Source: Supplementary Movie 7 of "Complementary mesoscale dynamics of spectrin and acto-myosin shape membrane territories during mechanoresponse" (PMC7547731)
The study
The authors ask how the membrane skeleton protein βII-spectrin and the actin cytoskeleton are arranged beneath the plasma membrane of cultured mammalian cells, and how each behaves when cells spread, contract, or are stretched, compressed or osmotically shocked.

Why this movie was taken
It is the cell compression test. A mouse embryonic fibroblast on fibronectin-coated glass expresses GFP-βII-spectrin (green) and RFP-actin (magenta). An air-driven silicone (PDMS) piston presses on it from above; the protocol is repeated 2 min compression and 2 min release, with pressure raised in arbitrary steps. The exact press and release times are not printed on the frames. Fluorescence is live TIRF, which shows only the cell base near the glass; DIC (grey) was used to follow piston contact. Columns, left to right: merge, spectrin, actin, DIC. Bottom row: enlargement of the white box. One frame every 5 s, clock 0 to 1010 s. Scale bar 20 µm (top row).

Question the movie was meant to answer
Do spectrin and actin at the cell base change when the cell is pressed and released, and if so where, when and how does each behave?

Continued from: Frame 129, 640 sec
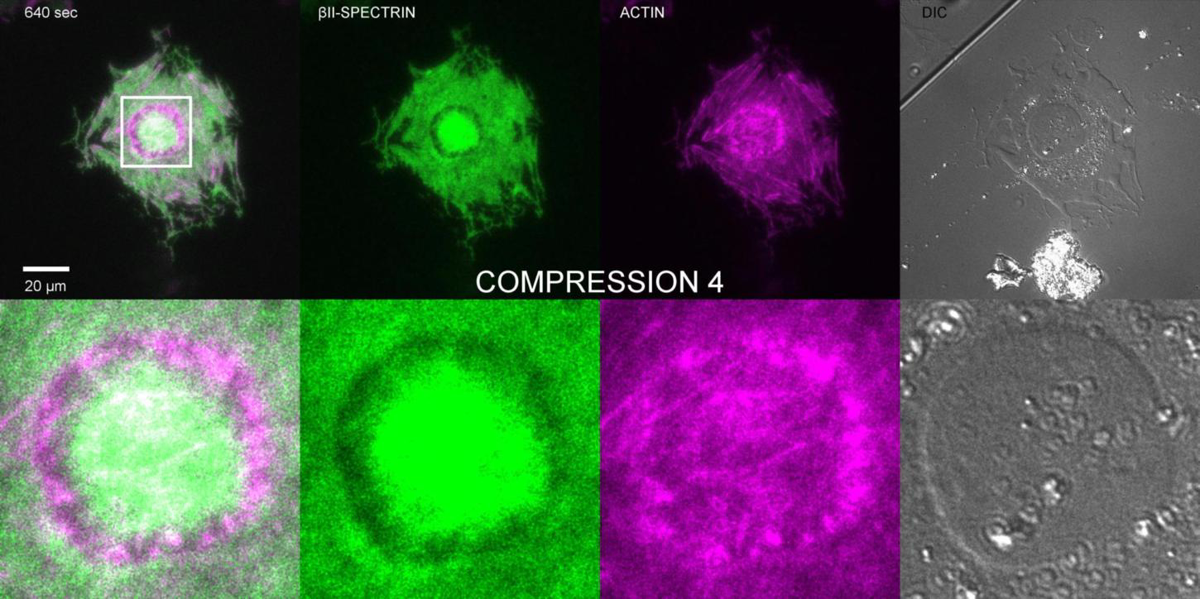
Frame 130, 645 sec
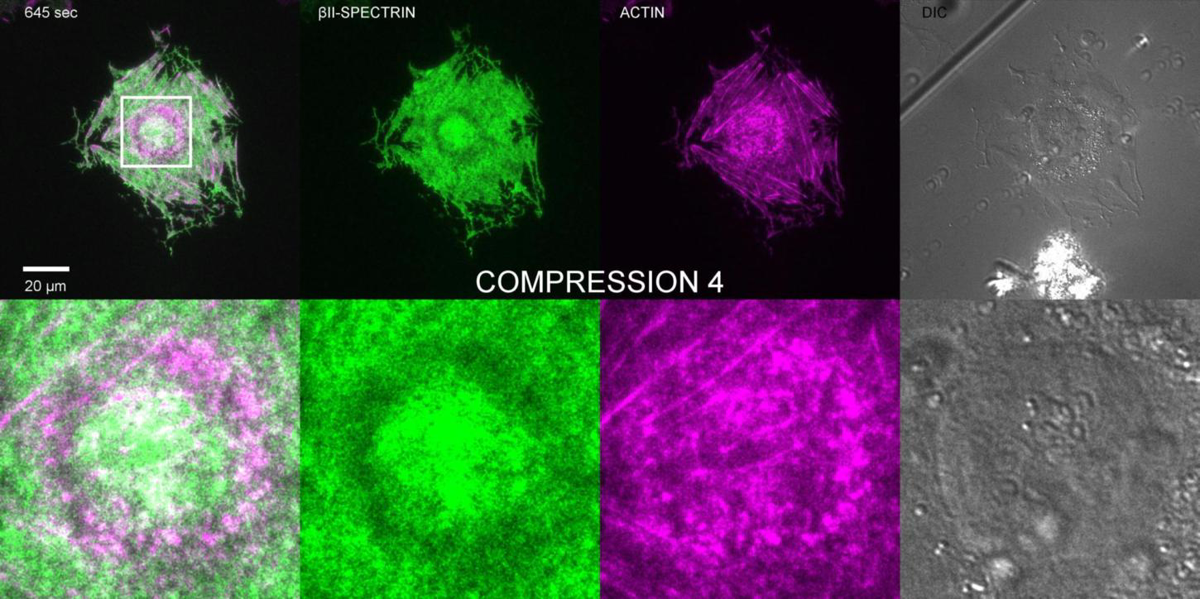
The fourth press has just come off, and the cell base repeats the fast first step of recovery seen at 480 s. The piston edge and debris blur in DIC within this 5 s, so I infer unloading although the caption still reads compression. Organelles also crowd back at parts of the nuclear border, consistent with the nucleus rounding up.

Spectrin's saturated disc shrinks to a ragged, lobed patch, and the gap around it becomes shallower and less sharply edged. The fluorescence is in better focus now, so blur does not explain this. Cortex springing away from the glass, perhaps with spectrin mesh relaxing back into the gap, fits the speed.

Actin lags: clumps still ring the nucleus, and puncta extend beneath it among fine straight filaments. Their persistence confirms that the dimming at 640 s was largely defocus. Actin assemblies therefore outlast the load, probably because they need disassembly to clear. Peripheral stress fibres remain anchored.

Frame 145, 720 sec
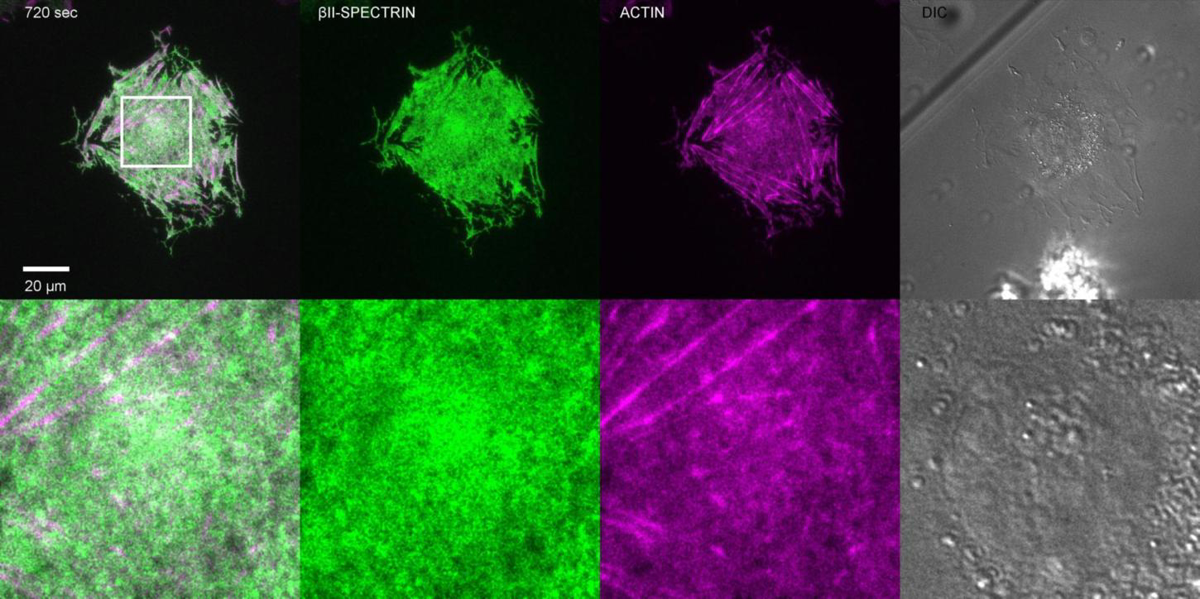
The unloaded cell mixes its two networks again, at about the pace seen after press three. By 660 s most actin clumps around the nucleus have dissolved and spectrin has nearly refilled its ring, leaving a diffuse central rise. If this press was indeed stronger, clearance within 15 s suggests that the extra load neither tore the mesh nor slowed recovery. Probably the actin clumps disassemble once strain ends while the connected spectrin mesh relaxes, with membrane resettling contributing.

A slower phase follows in actin. Fine filaments beneath the nucleus, exposed as the clumps clear, stay distinct through about 680 s and then fade by 720 s, consistent with turnover. Meanwhile a fibre from the lateral anchor becomes a longer, clearer straight line past the nuclear edge, through retensioning, reassembly or return to the TIRF field.

Slight central spectrin enrichment remains. The main peripheral bundles hold, but the margin between them does not: notches have opened and thin tethers are left outside, so by 720 s the basal footprint is about 15% smaller than at the start. Repeated loading, contractility or light damage could each cause this retraction.

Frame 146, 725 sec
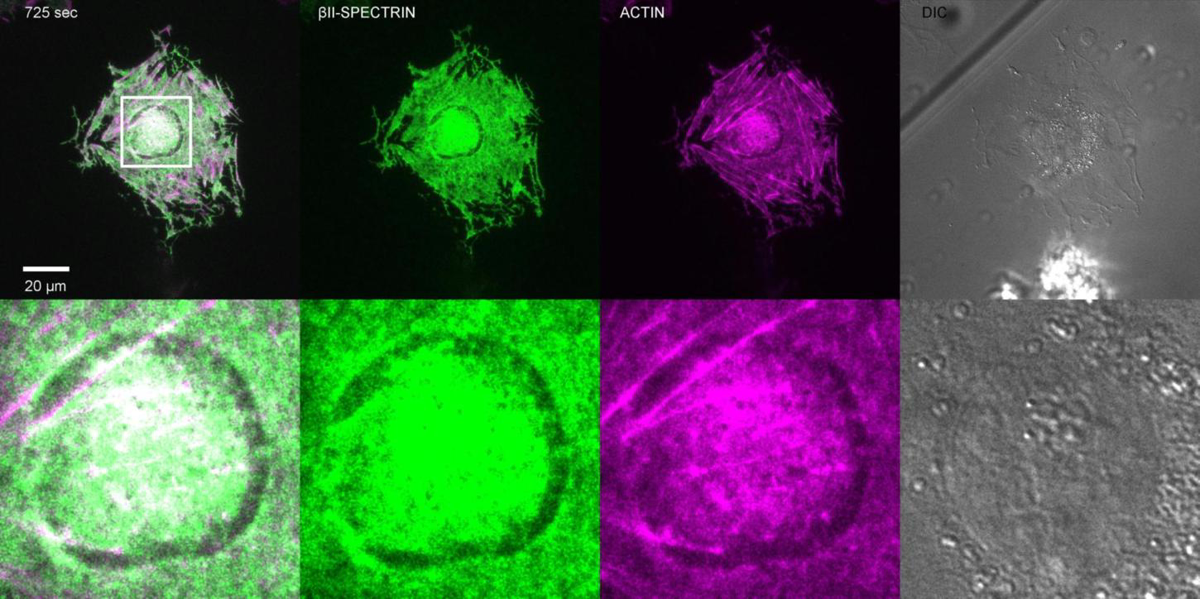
The nucleus has probably just been driven onto the cell base by a fifth press. Within 5 s, spectrin beneath it jumps from a mild central rise to a saturated disc dotted with small gaps, inside a sharply bounded depleted ring. DIC is unchanged from 720 s and the piston is not yet in focus, so that exposure probably preceded contact, and flattening is inferred from the base.

Actin also brightens under the nucleus, while much of the ring is dim in actin too and has no clumps: both proteins drop there by about 15%. This shared early loss strengthens the 565 s idea that cortex first lifts where it bends around the nuclear edge; spectrin-specific displacement would then come later, if at all. The ring is interrupted toward the lateral anchor, where actin fibres cross or skirt the margin, so these may hold the cortex down. They brighten along paths already visible at 720 s, which favours pressing toward the glass over new assembly. Peripheral stress fibres stay anchored.

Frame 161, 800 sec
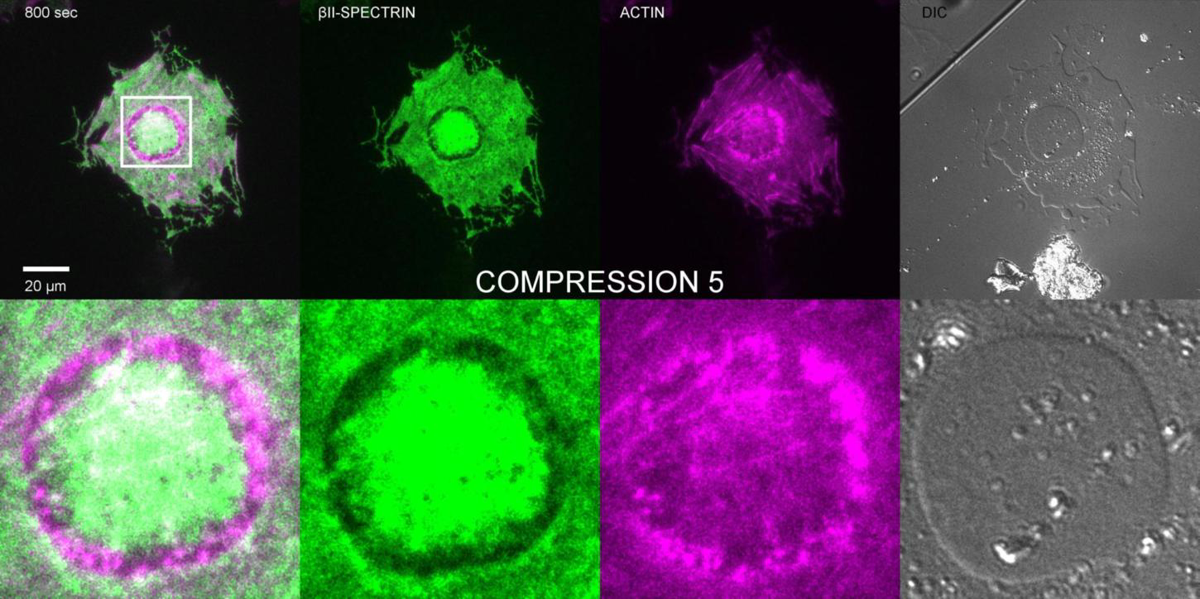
The nucleus is now fully flattened, and the cell deepens the spectrin gap while ringing it with new actin. The piston is in focus by 740 s, confirming the fifth press, and the nuclear outline in DIC is smooth and round, closely matching the ring. The gap that appeared within 5 s keeps losing spectrin for about 35 s more, to 760 s. At 740 s much of it is still dark in both proteins, with faint actin at its outer margin. Actin forms beads there by 750 s, clumps by 760 s, and a chain spreading inward across the gap by 775–790 s, while the spectrin disc loses about a fifth of its area and frays at its edge.

This repeat supports two stages. Cortex probably lifts first at the nuclear edge, dimming both proteins; then, from about 745 s, actin rises there while spectrin is still falling, which a height change alone cannot produce. Spectrin displacement with actin assembly or bunching fits. The spectrin gap also extends toward the lateral anchor, so the fibres there delayed depletion rather than prevented it.

At 800 s the clumps are dimmer, but stress fibres across the cell look hazy too, so defocus may explain much of this.

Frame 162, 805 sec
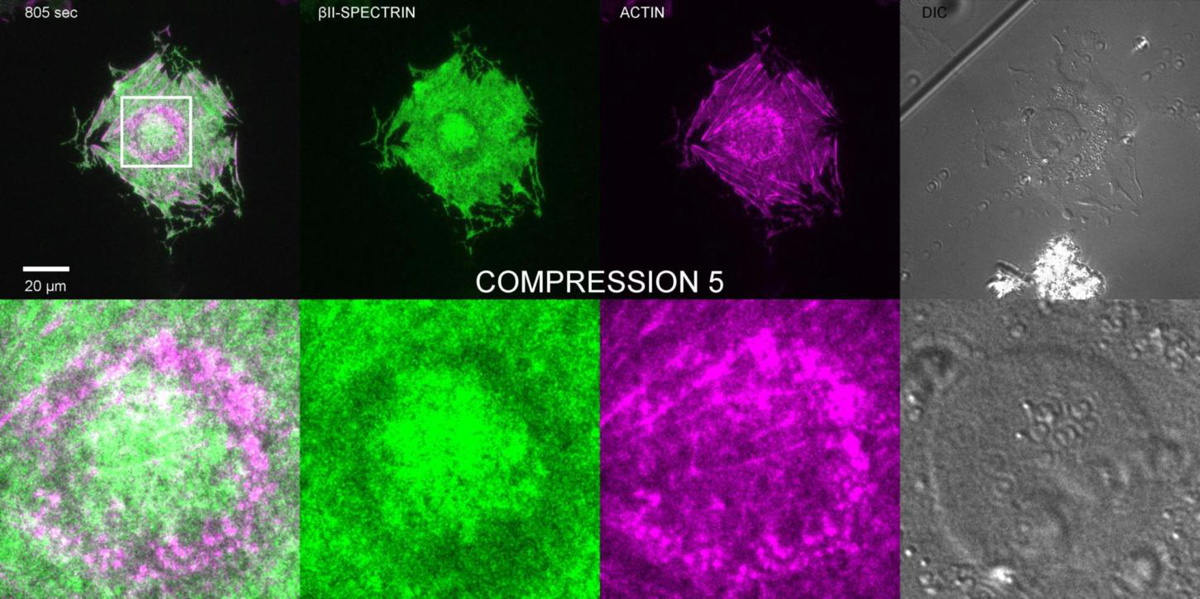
The fifth press has just come off, and spectrin again begins recovering before actin. In DIC the piston edge and debris lose focus within this 5 s, so I infer unloading although the caption still reads compression. The nuclear outline also grows fainter and organelles sit closer to parts of its border, consistent with the nucleus rounding up.

Spectrin's saturated disc contracts to a smaller, ragged patch, while the sharp gap becomes a broad, shallow dip. The fluorescence is better focused now, so blur does not explain the shallower gap. Cortex probably springs off the glass under the nucleus, while stretched spectrin mesh relaxes back at the rim.

Actin clumps still ring the nucleus, now resolved as separate puncta reaching inward among fine straight filaments, so the dimming at 800 s was mostly defocus. Spectrin signal rises here before the actin clears, so actin clumps alone probably do not keep spectrin out; strain or membrane shape more likely does. Peripheral stress fibres remain anchored.

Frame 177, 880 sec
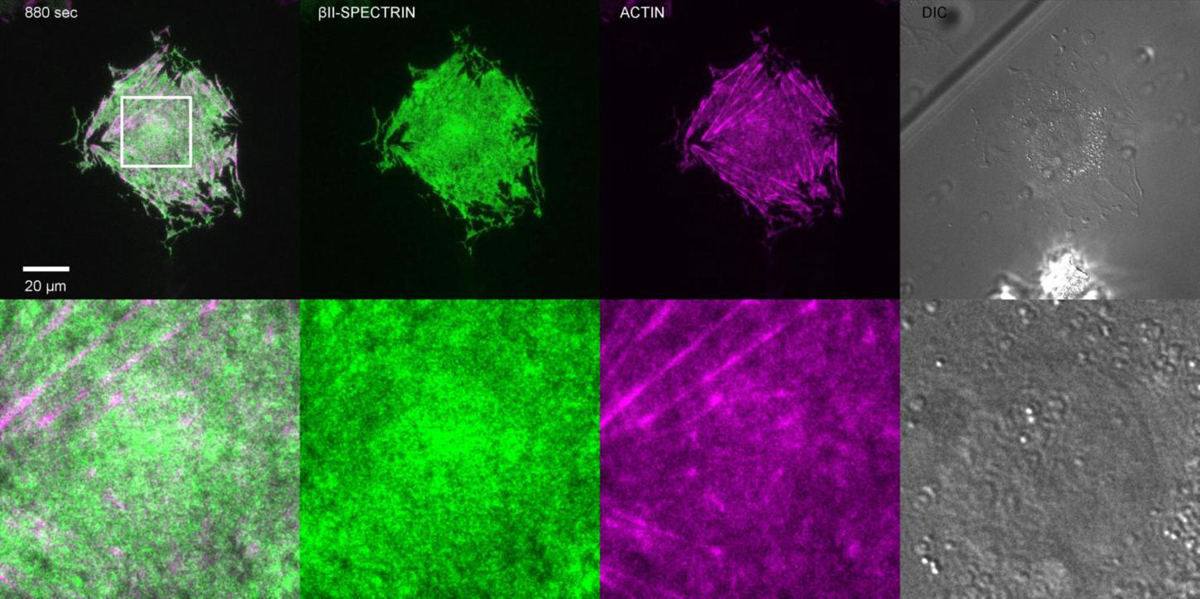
The cell recovers from the fifth press as it did from the earlier ones, so repeated loading has not visibly worn out either network. By 820 s the actin clumps around the nucleus have dissolved into haze and short filaments, and spectrin has refilled its ring, leaving only a broad central rise. Once strain ends, the actin assemblies probably disassemble within seconds while the still-connected spectrin mesh relaxes, with membrane resettling contributing.

The slower phase is again in actin. Haze under the nucleus thins through about 855 s, leaving a few short filaments and puncta that barely move, perhaps small bundles held at adhesions. Straight fibres from the lateral anchor stand out as the haze clears.

In DIC the nuclear outline stays visible through 840 s, then fades by 870–880 s. The nucleus may therefore regain its height more slowly than the cortex remixes, although focus affects this contrast. Mild central spectrin enrichment persists, and peripheral stress fibres remain anchored.

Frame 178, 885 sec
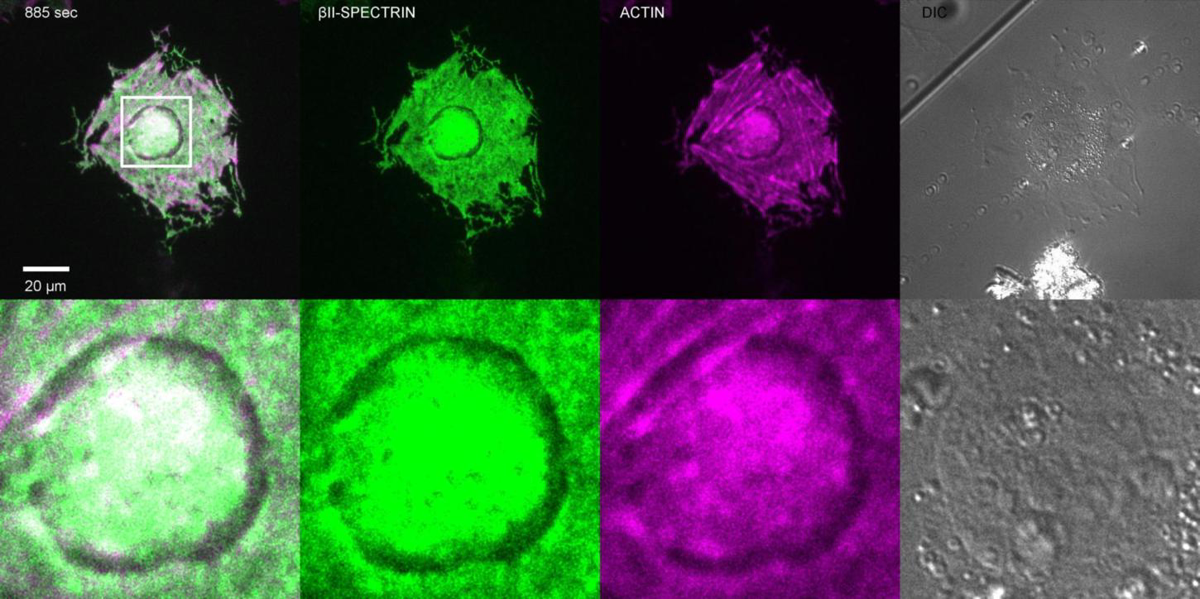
The cell takes a sixth press on its nucleus and repeats the early response within 5 s, with the cortex parting around the nuclear edge before any actin clumps form. In DIC the piston is still arriving: its debris has begun to sharpen but its edge is blurred, and the nucleus does not yet look smooth, so flattening is inferred from the base. Spectrin jumps to a saturated disc inside a nearly closed depleted ring.

The ring is dim in actin too, and both proteins fall there by about a quarter. Under the nucleus, actin brightens as a broad haze rather than as new filaments. This again favours cortex, and perhaps soluble actin, being squeezed toward the glass while membrane lifts at the strained margin, although rapid spectrin thinning by stretch could add to it.

Toward the lateral anchor, the gap straightens and runs between two actin fibres already present at 880 s, then breaks up. Anchored bundles probably hold the cortex down and steer where it lifts. The fibres look softer, largely from defocus, but the peripheral ones remain anchored.

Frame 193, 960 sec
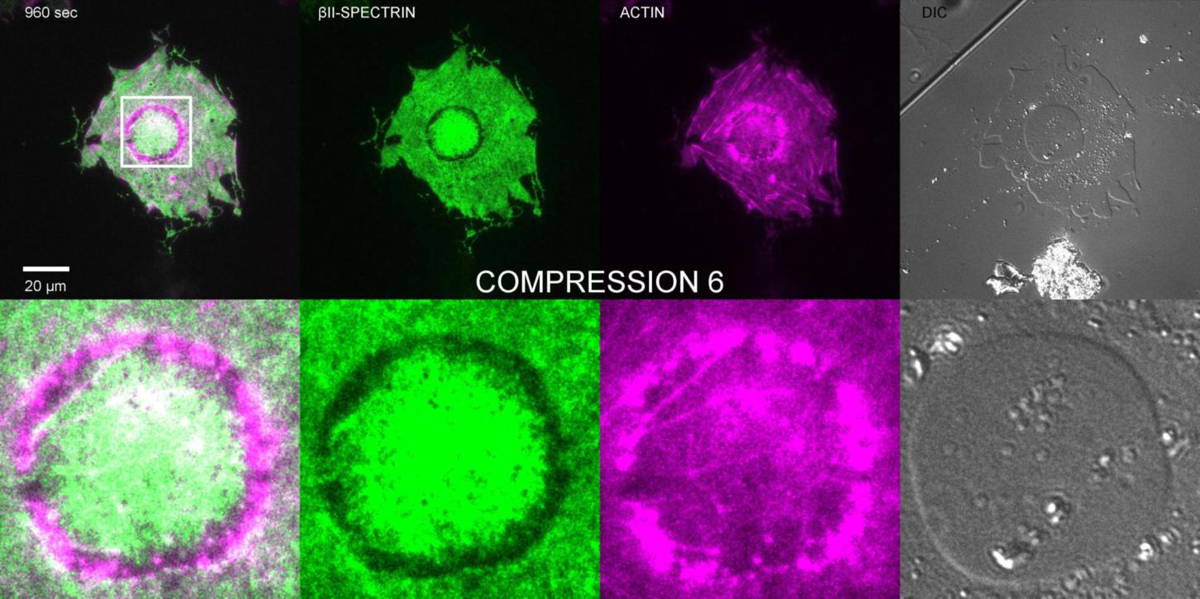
The cell builds its actin ring again, from outside inward, into the spectrin gap, which itself deepens for about 30 s before levelling off. At 900 s the gap is dark in both proteins, with actin beads along parts of its outer margin. Beads line more of the rim by 910 s and thicken through 920–935 s. They cross the gap by 950 s and form a broken, thick belt by 960 s. The first beads come about 15 s after loading, as before, but the gap takes about 55 s to half fill, against about 45 s in press five and 30 s in press four. Actin may start on a fixed delay and then need longer to cross a wider gap or settle lifted cortex. The strip between the anchored fibres fills late, perhaps because cortex there stays lifted longer.

Spectrin stays depleted where actin is now bright, so lifting alone cannot explain its continued absence. Its disc shrinks slightly and frays, consistent with displacement or unlinking at the strained nuclear edge, which DIC shows as a smooth round outline.

The 885 s actin haze was partly defocus, since fine filaments and puncta resolve by 900 s. Defocus also softens actin at 960 s, but peripheral fibres remain anchored, and some notches at the retracted margin fill in.

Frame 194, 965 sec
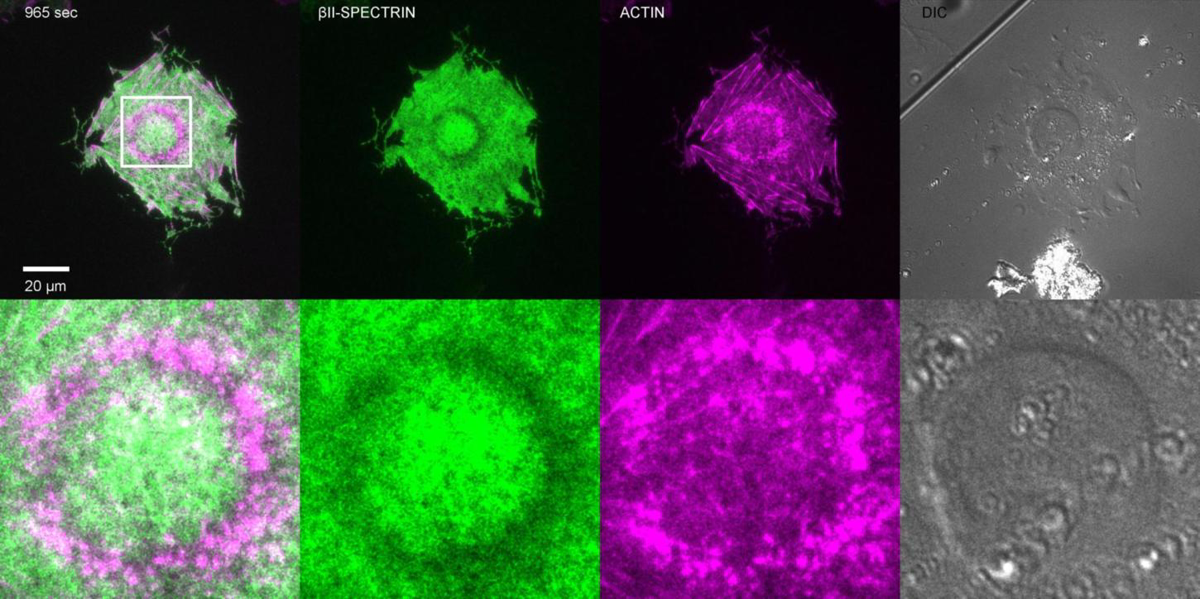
The sixth press has just come off, and the cell base springs back before its actin ring can disassemble. The compression caption disappears, the piston edge and debris blur in DIC, and organelles settle closer to parts of a fainter nuclear outline, consistent with the nucleus starting to round up.

Within this 5 s, spectrin's saturated disc contracts to a ragged central patch, and the sharp gap around it becomes a broad, shallow dip extending further inward. Cortex probably lifts away from the glass as the nucleus unloads, while the connected spectrin mesh relaxes back from the outer side. Spectrin signal is already rising where actin clumps remain, again suggesting that actin does not simply exclude it.

The thick actin belt persists as separate clumps and puncta reaching inward. Better focus helps resolve them, so they need not have fragmented. The dark pocket toward the lateral anchor has largely filled in both proteins, which favours lifted cortex resettling there. Peripheral stress fibres remain anchored.

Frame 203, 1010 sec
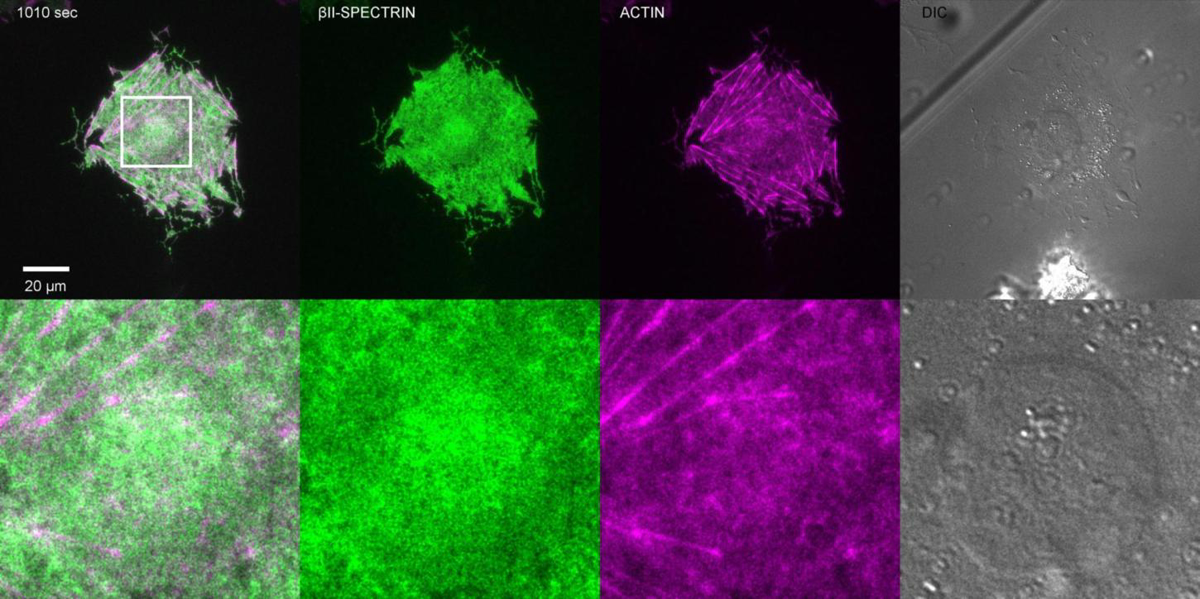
The unloaded cell dismantles its last actin ring and re-blends its two networks, so around the nucleus the response is reversible even after six presses. The clumps shrink by 970 s and are mostly haze and puncta by 980 s. A few, on the nuclear side away from the lateral anchor, last until about 990–995 s. Spectrin's dip is already shallow at 970 s and nearly filled by 980 s, leaving a broad central rise. This pace again suits disassembly of load-sustained actin and relaxation of connected mesh, with membrane resettling contributing.

Actin haze then thins to 1010 s, while straight fibres from the lateral anchor stand out. Beneath the nucleus, a thin straight filament re-emerges where one lay at 560, 720 and 880 s, so it probably survived the presses as a small, stable bundle rather than forming anew.

The nuclear outline is faint but still visible in DIC at 1010 s, so nuclear shape may recover more slowly than the cortex. The main peripheral bundles remain anchored, but the margin does not fully recover: the footprint is still 10–15% smaller than at the start. The repeated, reversible sorting stayed around the nucleus, with spectrin depleted first and actin filling in later.

